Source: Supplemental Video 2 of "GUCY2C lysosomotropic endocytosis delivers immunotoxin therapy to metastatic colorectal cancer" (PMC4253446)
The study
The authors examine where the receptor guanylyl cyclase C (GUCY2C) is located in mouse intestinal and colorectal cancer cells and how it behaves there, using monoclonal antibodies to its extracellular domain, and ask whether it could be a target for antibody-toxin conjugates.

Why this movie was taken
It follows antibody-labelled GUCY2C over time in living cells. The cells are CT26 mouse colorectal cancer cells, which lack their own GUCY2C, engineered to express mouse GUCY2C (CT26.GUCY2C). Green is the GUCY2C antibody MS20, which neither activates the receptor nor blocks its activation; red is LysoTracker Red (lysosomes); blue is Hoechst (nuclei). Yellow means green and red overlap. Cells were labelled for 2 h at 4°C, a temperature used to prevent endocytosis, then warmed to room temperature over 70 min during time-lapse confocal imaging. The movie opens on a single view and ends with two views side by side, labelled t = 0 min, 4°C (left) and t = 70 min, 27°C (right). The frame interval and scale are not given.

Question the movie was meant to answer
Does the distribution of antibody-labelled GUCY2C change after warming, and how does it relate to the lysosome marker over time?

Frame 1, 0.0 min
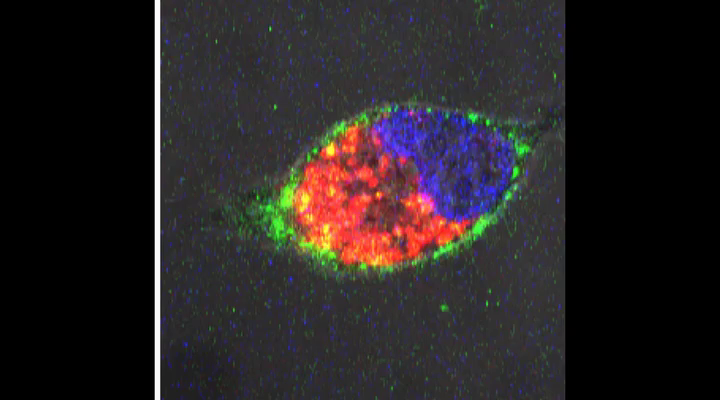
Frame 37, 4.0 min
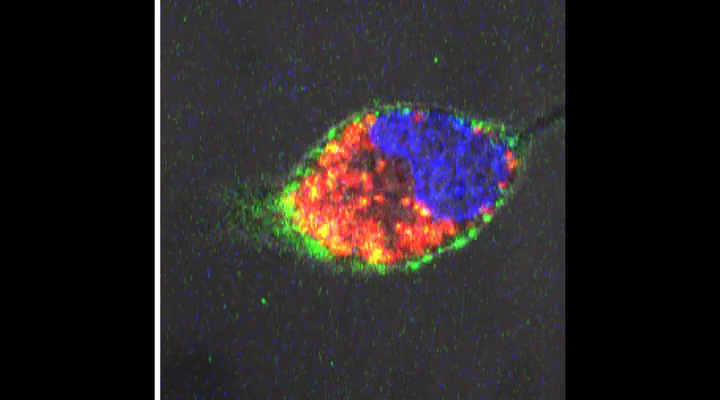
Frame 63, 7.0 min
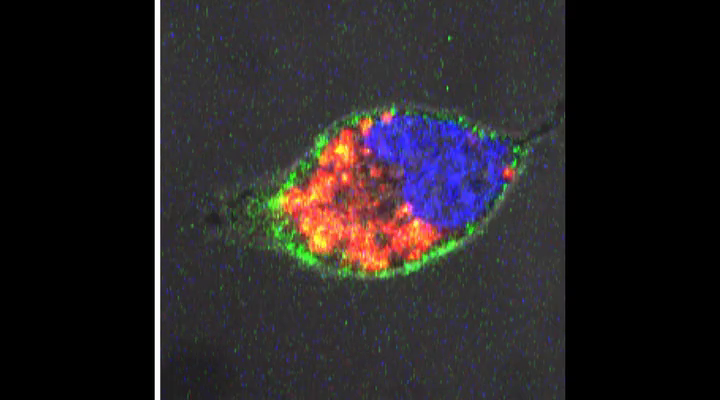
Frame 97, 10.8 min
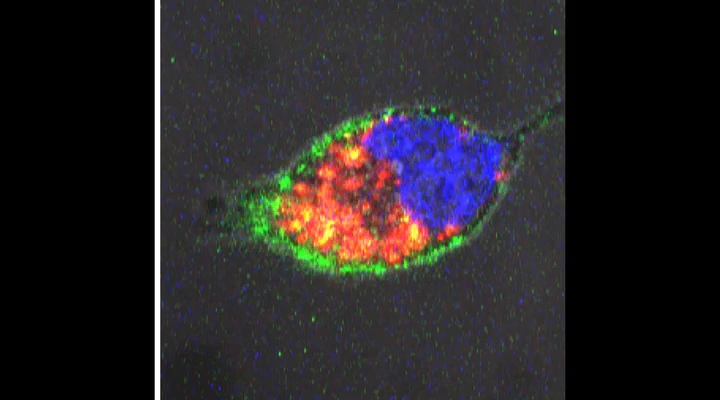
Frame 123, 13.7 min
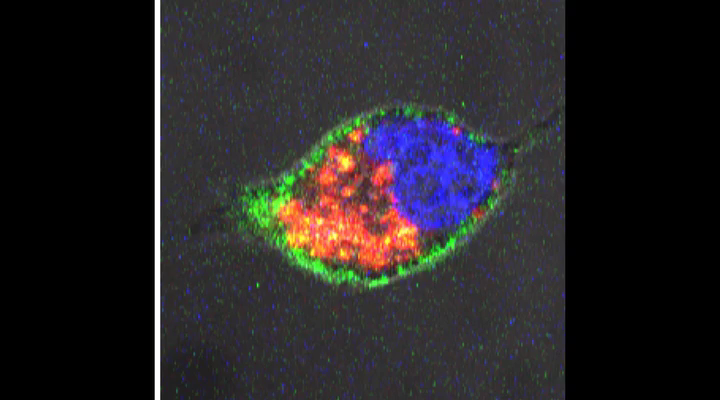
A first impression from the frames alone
Surface-labelled GUCY2C moves partly into an acidic compartment without agonist. Seen: MS20 begins as a nearly continuous rim with mostly peripheral LysoTracker overlap. It ends as a broken rim plus foci throughout the acidic cluster, some along the nuclear indentation and well clear of the rim. Total MS20 stayed within about a fifth of its start (earlier note), so this looks like redistribution. Known: MS20 neither activates the receptor nor blocks activation, and cold labelling marks surface receptor. Inference: constitutive or antibody-crosslink-assisted endocytosis towards late endosomes or lysosomes. This matters because a non-agonist antibody could then carry a toxin inward. LysoTracker dimming exaggerates the yellowing.

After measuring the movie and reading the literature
Antibody-tagged gut receptor moves inside cell on warming
In one living cancer cell, antibody attached to a surface receptor in the cold fades from much of the rim and builds up in the region of acidic compartments beside the nucleus over about 70 minutes of warming, which is the result the source paper itself reports and plots.

The receptor GUCY2C was tagged at the surface of one living colon cancer cell in the cold and followed as the cell warmed. The first reader saw the tag leave the rim and appear among the acidic compartments, with no agonist. No test in this movie can say whether the deep spots are truly enclosed: there is no surface quench, no cell held cold, no Fab and no z-stack.

What can be measured agrees with the description, in 1 of 1 cell. Across about 120 distinct images total green stays near constant while green in the acidic cluster doubles, 50 to 99. A geometric measure that ignores red agrees at 3 of 3 mask thresholds: deep green roughly doubles and the nuclear-side rim dims by 16 to 41 per cent. Bright rim spots fall from 32 to 24.

Several measurements do not help the story. The share of green inside the red-defined area falls, 0.46 to 0.42, and the raw green-red correlation falls, 0.51 to 0.32. Bright deep spots over red barely trend, and at the strictest mask the deep share hardly changes. Fine-scale overlap beats a shifted control but is present from the start. Red loses over half its signal and is heavily saturated early, which may explain the first two and certainly exaggerates the yellowing. The movie shows gathering of antibody in the acidic region; it does not show overlap with individual acidic organelles increasing.

Bleed-through fails, because green rises at fixed red. Focus shift fits poorly, though nuclear texture changes. Photoconversion of LysoTracker to green is not excluded, but would not empty the rim.

The paper supplies what the movie lacks and reports the finding as its central result. Fixed cells kept cold show rim only; warmed cells show Lamp1 overlap. A time course at room temperature rises only with the receptor. Clathrin, not caveolin, is needed. MS20 alone does not activate the receptor. Toxin delivery is the paper's stated purpose. Another anti-GCC antibody conjugate was later reported to internalise.

One cause is untested. Live cells received primary then secondary antibody before warming, and crosslinking can send other receptors to lysosomes. Killing by a conjugate without secondary suggests that the secondary is not essential, but bivalency remains untested. The first reader had allowed for this.

Verdict: real in this cell, sensibly interpreted once the paper's controls are counted, and already reported. Nothing biological is left as new.

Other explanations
1. Crosslinking by bivalent MS20 plus secondary drives or boosts uptake (a sub-mechanism; about 50% that it contributes). For: Methods; crosslinking sends other receptors to lysosomes. Against the secondary being essential: MS20 toxin conjugate without secondary kills receptor-positive cells, not CT26, and clathrin knockdown removes most of the killing (Fig. 5); receptor is internal in cells stained after permeabilisation (Fig. 1A, 2B). Bivalency is untested.
2. LysoTracker Red photoconversion to a green product (about 7% as main cause; recalled, no paper found). For: red falls as cluster green rises. Against: rim loss with flat total; raw correlation falls rather than rises; green also rises where red is low (29 to 39, a check, a modest effect); Lamp1-stained fixed cells agree. Not excluded by the movie alone.
3. Focus or shape change (about 6%). For: nuclear texture falls 0.23 to 0.12, though Hoechst brightening may explain this. Against: outline sharpness 0.86 to 0.81 and nuclear area (convex-hull) about 10,300-11,300 px are stable; green over the nucleus stays 1-3 units while the cluster reaches 99 (other measures reach about 8).
4. Bleed-through of red (<3%): at fixed red (bin 80-120) green goes 11 to 82 while red falls.
5. Red dimming as display effect: real, exaggerates yellow, cannot itself raise green.

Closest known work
Nearest: PMC4253446 (source, opened): same movie, cells, antibody and conclusion, with controls the movie lacks. Left as new: nothing biological; only the measured warnings about red dimming, the falling red-mask share, and the untested secondary-antibody effect.
PMC5784926 (opened in passages): anti-GCC antibody conjugate bound on ice, internalised at 37°C in HEK293-GCC, lysosomal trafficking stated; differs in antibody, cells and fixed endpoints.
PMC4700114 (opened in passages): crosslinking triggers uptake and lysosomal targeting of transferrin, MHC class I and Her2 cargo; differs in receptor and in streptavidin crosslinker.
PMC5540934 (not opened, search text only): antibody-induced FGFR1 dimerisation promotes kinase-independent endocytosis.

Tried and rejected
Share of green within the LysoTracker mask: fell, and is confounded by the shrinking mask. Raw correlation: fell, and is confounded by red saturation early on. Counts of deep green spots over red: no clear trend, so not used as evidence for delivery. First fixed-depth profile had a mask spreading beyond the green rim late on, so was repeated at three thresholds. Literature searches for LysoTracker photoconversion found nothing relevant.

